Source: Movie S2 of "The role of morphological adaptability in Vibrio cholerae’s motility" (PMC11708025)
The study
The authors compare the normal comma-shaped form of the cholera bacterium (O1 El Tor strain N16961, single polar flagellum) with an elongated, filamentous form. They induce filaments with ampicillin and yeast extract in artificial sea water, then film both forms in media of different viscosity and measure how they move.

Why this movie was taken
It is an example recording of the filamentous form for the motility analysis. It is a single-panel, greyscale dark-field movie with illumination from one side; there is no fluorescent marker, and brightness is light scattered by the cell. Bright objects on the black background are bacteria. For motility work the paper gives a high-speed camera at 120 frames per second, but the rate of this file is not stated and no clock is printed. The medium is not given in the caption; motility was generally observed in a Tris-based buffer. Scale bar 10 µm.

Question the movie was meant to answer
How, if at all, does a filamentous cell move, and what do its body shape and orientation do over time?

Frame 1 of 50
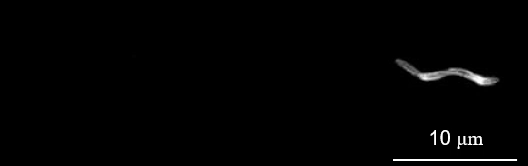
This is a *Vibrio cholerae* cell that has kept growing without separating. Ampicillin blocks the penicillin-binding proteins that crosslink peptidoglycan, and when septum building suffers more than side-wall growth, the cell lengthens into a filament. It spans about 8.5 µm end to end here, several times the usual 1.5–3 µm comma. The comma's curvature comes from CrvA, which polymerizes in the periplasm and biases wall growth to one side (PMC7695739). Continued over a longer body, that bias probably makes a helix, and the cell does bend alternately, with nearly 5 µm between successive bends on the same side. CrvA's part is a guess here, because the same work shows that β-lactams lower CrvA production. A single projection cannot tell a helix from a flat wave, although the uneven scattering along the body would suit segments tilted differently to the one-sided light.

In *V. cholerae*, a sodium-driven motor turns one sheathed polar flagellum, and the body counter-rotates to balance the torque. The filament probably has the same single motor but more drag, so the test is whether it can still swim, and whether its corkscrew body adds thrust when it rolls. If it rolls, the bends should appear to travel along a rigid body.

For now, the cell is continuous but not uniform in width. It narrows about a quarter and half of the way along, and very slightly at three quarters, which is where a cell of four normal lengths would try to divide. These may be stalled division sites, though one view could mistake a bend for a waist. The flagellum is not resolved, so neither the leading pole nor active swimming can be judged yet.

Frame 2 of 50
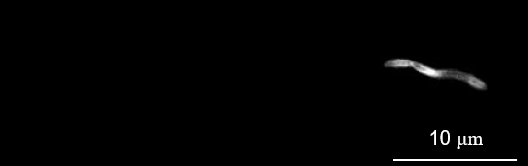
The filament has probably begun to show that it swims and rolls as one rigid body. The whole cell has moved about 0.9–1 µm, mostly along its long axis, while its end-to-end span stays near 8.5 µm and its overall orientation barely changes. Its bends now sit roughly a third of a repeat from their earlier places relative to the poles and are much shallower. The strongly scattering part has gone from two bends to a single one in the front half. That is what a helical body turning about its axis under one-sided light could do, and the flattening suggests that the helix is not round. A bacterium has no known machinery for actively flexing its wall like this.

The likely cause is the polar motor's reaction torque. However, one step cannot give the direction of roll: a third of a repeat backward or two thirds forward looks the same. Drift is less likely than swimming, but one step does not exclude it. The flagellum remains unresolved, so it could be pushing or pulling.

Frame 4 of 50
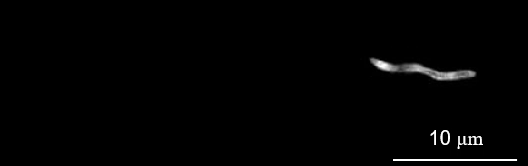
The filament keeps moving the same way and now looks like a rolling helix. It advances about 0.5 µm per frame, roughly along its own axis, with its span still close to 8.5 µm. Its bends pass rearward: the one first seen nearly 2 µm behind the leading pole is then about 2.6 and 3.6 µm behind it. A flat wave turning rigidly would flatten and invert in place, so this travel favors a helix, with the shifting bright segment as support.

Rearward travel, about 0.2 repeat per frame, is the simpler reading and favors the backward option left open earlier, although a forward roll of 0.8 turn per frame is not strictly excluded. On that reading the body advances about 2.5 µm per turn, half its repeat, so it slips through the fluid. The roll could add some thrust, but the unseen flagellum probably supplies torque and much of the push. Sustained axial movement makes simple drift less likely. The front pole is now identified, but not which pole carries the flagellum.

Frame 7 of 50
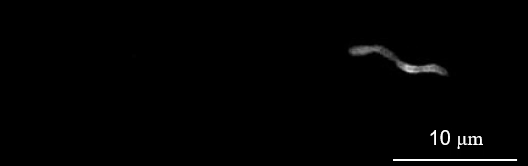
The filament keeps swimming the same way and has now rolled through a full turn since the start. Its bent shape in frame 5 is almost the same as in frame 1, four frames before, and frames 6 and 7 repeat the sequence of shapes that followed. This is strong evidence for a rigid helix turned by the motor's torque. Over these three frames it advances about 2 µm while the bends pass rearward by roughly three quarters of a turn, about a quarter per frame. Advance is still near 2.7 µm per turn, much as before and short of the nearly 5 µm repeat, so the body continues to slip.

The leading half has probably tilted slightly out of the focal plane by the end: it dims and blurs, and the projected span falls from about 8.7 to 8.25 µm. A gap behind the front pole closes one frame later, so the cell has not broken. The gap opens beside the narrowing about 2.2 µm behind the pole, so a shallow division site could lie there even though the gap itself is an effect of light and focus. The body axis swings by about 5°, possibly a wobble accompanying the roll. If the file kept 120 frames per second, this would be roughly 80 µm/s and 30 turns/s, but that rate is unconfirmed.

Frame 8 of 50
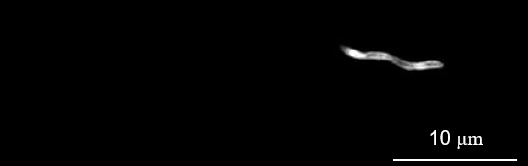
The filament continues its run, rolling about another fifth of a turn as it advances roughly 0.5 µm. The bend that lay about 2.3 µm behind the leading pole is now about 3.2 µm back, the next one has also shifted rearward, and an opposite bend now shows close behind the pole. Relative to the surroundings the bends almost stay put while the body slides forward through them, somewhat like a corkscrew. One step is too short to say that slip has really fallen.

The leading half scatters strongly and sharply again, and the span recovers to about 8.4 µm. This supports the earlier idea of a temporary tilt out of focus and shows that the front has not lost contents or wall integrity. The pole-to-pole line turns by another 3–4°, but poles lying off a helix's axis would shift it this much during a roll, so the wobble suggested earlier may need no real change of heading. Which pole carries the flagellum remains unknown.

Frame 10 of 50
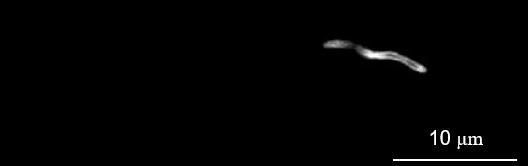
The filament keeps swimming pole-first while its helical body rolls, and it still slips. It advances about 1.4 µm as its bends pass rearward by roughly 2.1–2.5 µm, a little over half a turn, which gives about 2.5 µm per turn. The bends drift slightly backward relative to the surroundings, so the nearly slip-free look of the last step did not persist. A body wave moving backward past the fluid could add thrust, but the flagellum's share cannot be separated here.

The front segment dims again and a weakly scattering stretch follows it, yet the span holds near 8.5 µm. The same dimming appeared at the same roll phase four frames earlier, so it owes more to helix orientation and one-sided light than to a lasting tilt. Beneath this changing light, the cell stays narrowed about 2.2 µm behind the front pole, which could be a stalled division site. The trailing pole swings sideways by about 0.5 µm and the pole-to-pole line turns about 4°, which an off-axis pole could produce without a true turn.

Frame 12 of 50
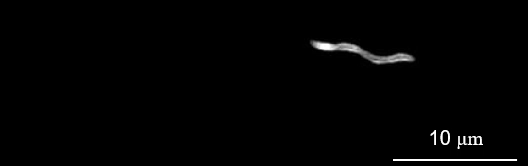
The filament continues its run as a rolling, rigid helix, with no sign of slowing beyond frame-to-frame scatter. It advances about 1 µm while its bends pass rearward by roughly 1.8 µm, a little over a third of a repeat, and an opposite bend appears behind the leading pole. That gives nearly 3 µm per turn, so slip persists. Most of the bend shift comes in the first step. In the second, the bends nearly hold still relative to the surroundings, as they did around frame 8. An uneven helix seen in projection could produce such jumps without the motor changing speed.

The front segment goes from dim to the most strongly scattering part of the cell within two frames, and the weak stretch behind it fills in. The span stays near 8.6 µm. This fits segments rolling through one-sided light. The brightness tells little about division, but the cell keeps a slight waist about 2.2 µm behind the front pole even when that region is bright. The trailing pole swings sideways by nearly 1 µm, far more than the leading pole, turning the pole-to-pole line about 5°. Wobble or an off-axis pole explains this as well as steering does.

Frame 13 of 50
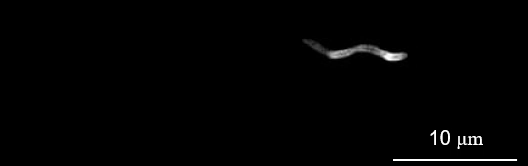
The filament keeps swimming along the same path, and its helical body makes one of its larger apparent roll steps so far. The cell advances about 0.6-0.7 µm while its bends pass rearward by 1.4-2.0 µm, around a third of a repeat. The bend about 3 µm behind the leading pole is now near 5 µm. Taken literally, that is about 2 µm per turn, but it follows a step in which the bends nearly held still. Averaged since frame 10, the figure is about 2.4 µm, so slip persists. A motor pulse is possible, though an uneven helix in projection explains the jump as easily.

The strongest scattering switches from the front segment to the trailing end in this single step, and the front dims. Segments rolling into and out of the one-sided light probably cause this. The span stays near 8.6 µm and the pole-to-pole line holds its angle, so the cell neither flexes measurably nor turns, and the last swing did not continue.

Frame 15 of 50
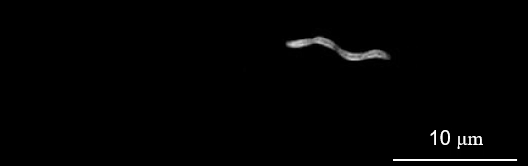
The filament keeps swimming while its body makes slightly more than half a turn, and this interval gives a good check on rigid rolling. The bends about 2.5, 5 and 7.3 µm behind the leading pole are replaced by bends a little farther back but on the opposite sides, as half a turn should do. In between, the bends sit at intermediate positions and become shallower without the body straightening. That favors rearward travel along a flattened helix over a flat wave flipping. The cell advances about 1.4 µm, so roughly 2.4 µm per turn, and slip persists.

A weakly scattering gap in the front half closes, and the weakest stretch moves from about 2.4 to 4 µm behind the pole, so it is mostly a steep limb rolling through one-sided light. The outline tells another story: through all three frames the cell is narrowed at the same places on its wall, about 2.2 and 4.5 µm from the front. Such fixed waists would suit stalled division sites. The trailing pole swings sideways by about 0.7 µm and mostly returns, with the span near 8.6 µm, so that swing looks like wobble or an off-axis pole, not steering.

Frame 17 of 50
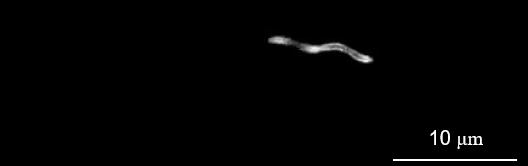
The filament keeps swimming while its helical body rolls slightly more than another half turn. It advances about 1.4 µm as bends pass rearward by 2.5–2.8 µm: the one 2.7 µm behind the leading pole reaches 4.5 and then 5.5 µm. That is roughly 2.3 µm per turn, like the last interval, so slip is steady. The bends drift backward through the surroundings in the first step and almost hold still in the second, again showing why only averages over several frames are reliable.

The leading pole now makes the larger excursion, swinging sideways by at least 0.5 µm and partly returning, with the span still near 8.6 µm. Both ends therefore probably lie off the roll axis, and the net 3° change in the pole-to-pole line needs no steering. The weak stretch moves from about 4 to 5.5 µm behind the leading pole, then another appears near 2 µm. Each lies on a limb of the same slope, so limb angle to the one-sided light sets the brightness. The narrowing of the outline about 2.2 and 4.5 µm from the front does not travel with it and remains a possible mark of stalled division.

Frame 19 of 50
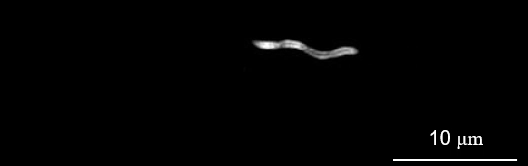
The filament is still swimming along its axis as it rolls a little under half a turn. Bends pass rearward by 2.0–2.2 µm (the one 3.6 µm behind the leading pole reaches 4.7, then 5.6 µm) while the cell advances about 1.3 µm, so each turn still gains only about 2.7 µm.

The cell advances unevenly, by about 0.5 and then 0.8 µm. Both poles move together, so the projection effect I suggested earlier cannot fully explain the steps in which bends hold still relative to the surroundings, as they do in the second step here. Varying thrust or drag as the uneven body rolls is one possibility; uneven spacing of the frames is another, because the bend shift is a poor measure of roll in a flattened helix and does not rule it out.

The weak limb near 2 µm brightens as it passes rearward, so light angle explains its faintness, while the slight narrowing near 2.2 µm stays where it was on the wall. The paired lines along the body are probably the two edges of one cell scattering light. The trailing pole swings by about 0.7 µm, turning the pole-to-pole line about 5–6°, within the earlier wobble.

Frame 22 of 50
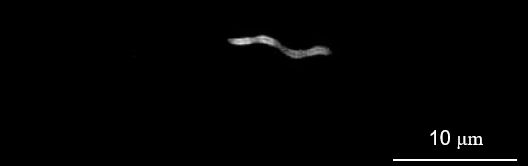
The filament completes almost a full turn while swimming straight, returning near to its starting shape. The bends about 3 and 5.7 µm behind the leading pole are replaced by bends on the same sides at about 2.8 and 5.4 µm, after passing through opposite-sided shapes. This is what a rigid rolling helix should do, complementing the earlier half-turn check. The trailing pole swings sideways by about 0.6 µm and returns, and the pole-to-pole line tilts about 5° and recovers to within about 1°. That ties the wobble to roll phase more firmly than to steering.

The cell advances about 2.1 µm, or roughly 2.2 µm per turn, somewhat less than before. Roll is nearer 0.3 turn per frame, so the motor may be turning the body faster with more slip, though small phase errors weaken that comparison. A front gap about 2.6 µm behind the pole closes one frame later and the weak limb moves rearward, so the cell is not parting there. Its outline still narrows at about 2.2 and 4.5 µm from the front, without deepening.

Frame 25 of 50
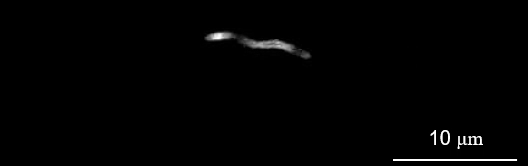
The filament keeps swimming pole-first while its body rolls about 0.7 turn. The bend 2.8 µm behind the leading pole jumps to about 4.8 µm, then moves only to 5.4 and 5.7 µm, so it nearly holds still relative to the surroundings. The cell advances 1.7–1.9 µm at a fairly even pace, or roughly 2.5 µm per turn, so slip persists. Average roll is a little under 0.25 turn per frame, so the faster roll suggested at frame 22 was probably not a lasting change in the motor.

By the end the mid-body looks flatter. The same flat shape was seen four frames earlier, one full turn before, and it comes when the body shows its shallow side. This is what a rigid helix that is flattened, with one cross-axis wider than the other, should do, and it would also make steady rotation look jerky; flexing is not needed. The front segment brightens strongly, and the weakest stretch behind it shifts from about 2.2 to 2.8 µm, while the waist in the outline stays near 2.2 µm. The pole-to-pole line turns about 4°, still within the earlier wobble.

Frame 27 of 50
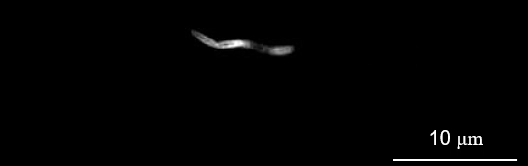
The filament keeps swimming while its helical body rolls about another half turn. The bend 1.7 µm behind the leading pole passes to about 2.7 and then 4.1 µm, and an opposite bend appears in front of it, while the cell advances about 1.1–1.2 µm. That is roughly 2.3 µm per turn, so the body still slips, and its bends drift backward through the surroundings.

The flattened mid-body did not last: within one frame it shows deep bends about 2.5 µm apart, then shallower ones. Such quick recovery fits a flattened helix seen at different roll angles better than a lasting shape change, though slight elastic flexing is not excluded. The projected span dips from about 8.7 to 8.3 µm, and the pole-to-pole line swings about 3° and largely returns, as roll-linked wobble would do.

The weakest stretch shifts rearward from the front third to about 5.5 µm behind the leading pole, as a limb passing through the light would. It crosses a narrowing near 4.5 µm, at mid-body, that does not move with it. That fixed waist resembles a division site, and it stays shallow.

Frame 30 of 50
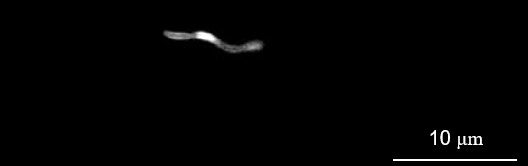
The filament keeps swimming along its line and rolls about three quarters of a turn, with slightly more ground gained per turn. The bend about 2.1 µm behind the leading pole passes to 2.9, 4.3 and then 5.6 µm, an opposite bend forms ahead of it, and the cell advances about 2.3 µm. That is roughly 3 µm per turn, still below the repeat of nearly 5 µm. Roll stays near 0.25 turn per frame while advance reaches nearly 0.8 µm per frame, at the high end so far. Drag or thrust varying with roll phase could explain this without a change in the motor, and three steps cannot show a lasting speed-up.

The strongest scattering moves rearward with the bends, from the front tip to about 3.5 µm behind it. The trailing end nearly vanishes for one frame, then returns blurred, so it has not lysed or detached. The projected span falls from about 8.8 to 8.2 µm in the last two steps, probably because the tail has tilted out of the focal plane, not because the cell has shortened. The 4–5° swing remains within the earlier wobble.

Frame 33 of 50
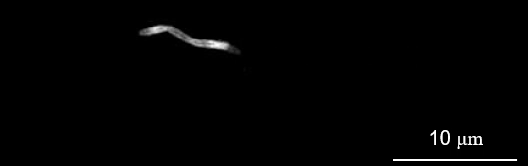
The filament keeps swimming along its axis while its helical body rolls about three quarters of a turn, but it gains less ground per turn than in the last interval. It advances about 1.9 µm as the bend 3.2 µm behind the leading pole passes to roughly 5.0, 5.4 and 7.0 µm, which gives about 2.5 µm per turn. The higher advance at frame 30 was therefore not a lasting speed-up. The rolling again looks fast, slow, then fast, with the bends nearly holding still relative to the surroundings in the middle step. The steady pace of the leading pole favors an uneven helix seen in projection over a stalling motor, though it does not settle the matter.

The trailing end is sharp again one frame later and the span recovers to about 8.5 µm, supporting a brief tilt out of focus. The tail tip dims once more at the end, probably for the same reason or because of the one-sided light. The pole-to-pole line turns about 5° and then eases back slightly, still within the earlier wobble.

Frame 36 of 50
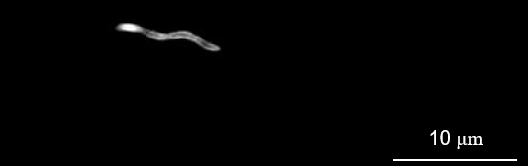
The filament keeps swimming pole-first as its helical body rolls about three quarters of a turn. The bend 2.2 µm behind the leading pole passes to roughly 3.1, 4.8 and 5.5 µm, and an opposite bend forms ahead of it. The cell advances about 1.8–1.9 µm at a fairly even pace, near 2.4 µm per turn, so its bends slip backward through the surroundings. The pole-to-pole line swings about 4° and returns, and the tail that had dimmed reappears at once, as expected from wobble and changing orientation to the light.

A kink or narrowing stays about 2.3 µm behind the front pole in every frame here, and a second near 4.5 µm, while the bends move past them. They are therefore fixed sites on the wall, in line with the waists seen since the start. They lie close to a quarter and half of the way along a contour of nearly 9 µm, with a fainter one at three quarters, so the filament is marked off into four comma-sized units. Division sites stalled by ampicillin are the likely reading. The cell still turns as one connected body and the narrowings do not visibly deepen, but dark-field cannot show whether any septum has closed.

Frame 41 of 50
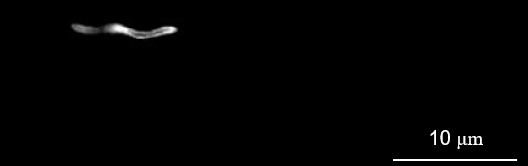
The filament's rolling is especially regular here: its shape and scattering nearly repeat every three frames. The strongest scattering goes front, tail, mid-body, then front, tail, mid-body again, each time with almost the same bend pattern. This is strong evidence that brightness follows roll angle under the one-sided light, as expected of a rigid helix. Bends return slightly short of a full turn, giving about 0.3 turn per frame rearward; a faster forward roll could alias to the same pattern.

The cell advances about 3.5 µm in roughly 1.5 turns, or 2.3 µm per turn. It therefore still slips, at a fairly high 0.7 µm per frame.

The pole-to-pole line also wobbles in time with the roll, but its net change of about 10° is larger than before, so a small heading change may be added. The narrowings about 2.2 and 4.5 µm behind the leading pole are present at every roll phase, whatever the brightness there, so they belong to the wall and not to the lighting. They stay shallow and do not progressively deepen, as stalled division sites would.

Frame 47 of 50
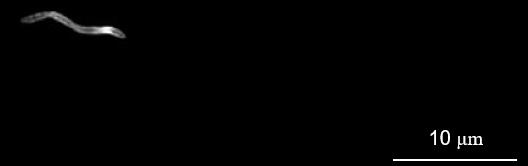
The filament keeps swimming pole-first as a rigid rolling helix, advancing about 4.1 µm (nearly 0.7 µm per frame) with no reversal or flick, the turns that *V. cholerae* makes between runs in other work (PMC13554207). Its bends pass rearward through roughly 1.7–1.8 turns, so the cell gains about 2.3 µm per turn and still slips. Two closely matching shapes and scattering patterns return after four frames and another after three, placing one turn between these intervals and pointing to steady motor torque, if the rearward reading is right.

The pole-to-pole line tilts by about 8–9° in the first two steps and then stays near 8°, yet the midpoint keeps to nearly the same line. This looks more like wobble or a tilted body than steering.

The weak gap about 2 µm behind the leading pole returns strongly only at one roll phase, so its depth is a lighting effect. The outline is nevertheless narrowed there in every frame, and again near mid-length, so shallow stalled constrictions remain the likely reading.

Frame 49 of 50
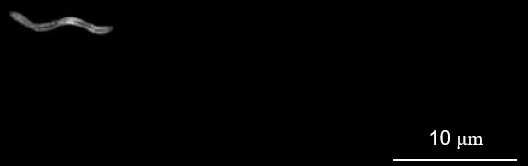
The filament is still swimming pole-first, and its helical body makes another clean half turn. The bends 2.5, 5 and 7.1 µm behind the leading pole are replaced by opposite-sided bends at about 2.3, 4.9 and 7.3 µm, passing through an intermediate shape. That repeats the frame 15 check and again fits a rigid helix turned by the polar motor's reaction torque. The cell advances about 1 µm, or roughly 2 µm per turn, so slip is a little greater than usual. The front pole gains only about 0.25 µm in the second step, and the midpoint 0.4 µm, too short a lapse to call slowing.

The pole-to-pole line dips from about 9° to 6° and returns to 8°, as wobble would do. The weak gap near 2 µm opens for one frame and fills in with the roll, while the slight waist there remains, so the filament still shows no progress toward separating.

The cell has now covered about 31 µm without reversing. Length alone has therefore not stopped this filament swimming, although how thrust is shared between body and unseen flagellum, and which pole carries it, remain unresolved.

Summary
This *Vibrio cholerae* filament, about 8.2–8.8 µm long in projection and nearly 9 µm along its contour, probably swims by a single sodium-driven polar motor. The motor would turn an unresolved flagellum while the body counter-rotates. From frames 1 to 49 the front pole moved about 31 µm with no reversal, averaging 0.65 µm per frame. The bends passed rearward by about 0.27 turn per frame, roughly 13 turns in total. Four-frame repeats (frames 1–5, 8–12, 21–25), half-turn shape swaps (13–15, 47–49), a near-full turn (19–22) and near-repeats every three frames (36–41) fit a rigid rolling helix. The helix is flattened, about twice as wide across one axis as the other, so the body looks shallow twice per turn. Its curvature may come from CrvA-biased wall growth, which is a guess here. Each turn gained about 2–3 µm, on average 2.4, less than the repeat of 4.6–5 µm, so the body slipped. Throughout, the filament was narrowed at about a quarter, half and, faintly, three quarters of its length, probably where ampicillin stalled division. The file has no clock; if it kept 120 frames per second, this is nearly 80 µm/s and a little over 30 turns/s.

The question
The movie answers the question partly. It clearly shows that this filament moves persistently, pole-first and without reversing (frames 1–49). Its bends travel rearward while its span hardly changes, so its body shape is best read as fixed but rolling (frames 1–5, 13–15, 19–22, 36–41). The pole-to-pole line wobbles by several degrees, mostly within about 4–13°, around a nearly straight path tilted about 7° (compare frames 1, 10, 19, 30 and 49). In the last step (49–50) both advance and roll nearly stop; a motor pause or an irregular frame interval would look the same. The movie does not show which pole carries the flagellum, how much thrust the body adds, or the roll direction beyond doubt. One cell without a comma-shaped control cannot show whether filamentation helps or hinders swimming.

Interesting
1. The bends drift backward through the fluid, so the rolling body may add thrust. The drift is well supported if roll is rearward; added thrust is a guess. Test: film faster with a labelled sheath, compare *crvA*-deleted filaments, and vary viscosity.

2. Apparent roll often looks fast, then slow (frames 22–25, 30–33), mostly because the helix is flattened: allowing for this, nearly all steps fall between 0.15 and 0.35 turn. What unevenness remains tends to affect roll and advance together, and both nearly stop in the last step (49–50). Changing motor load or a brief motor pause could do this, and so could uneven frame timing; the movie cannot tell them apart. Test: time-stamped recording at a higher frame rate, with three-dimensional tracking.

3. The filament is marked into four comma-sized units by fixed waists about 2.2, 4.5 and, faintly, 6.7 µm along its contour. They persist at every roll phase (frames 1–50), while the weak-scattering stretches travel with the roll. Stalled division sites are likeliest; a chain of cells with closed septa is possible. The waists do not deepen. Each unit spans about half a helix repeat, so the filament may be a row of undivided commas. Test: image FtsZ and a fluorescent D-amino acid, which marks new wall, or use a membrane dye or cryo-electron tomography.

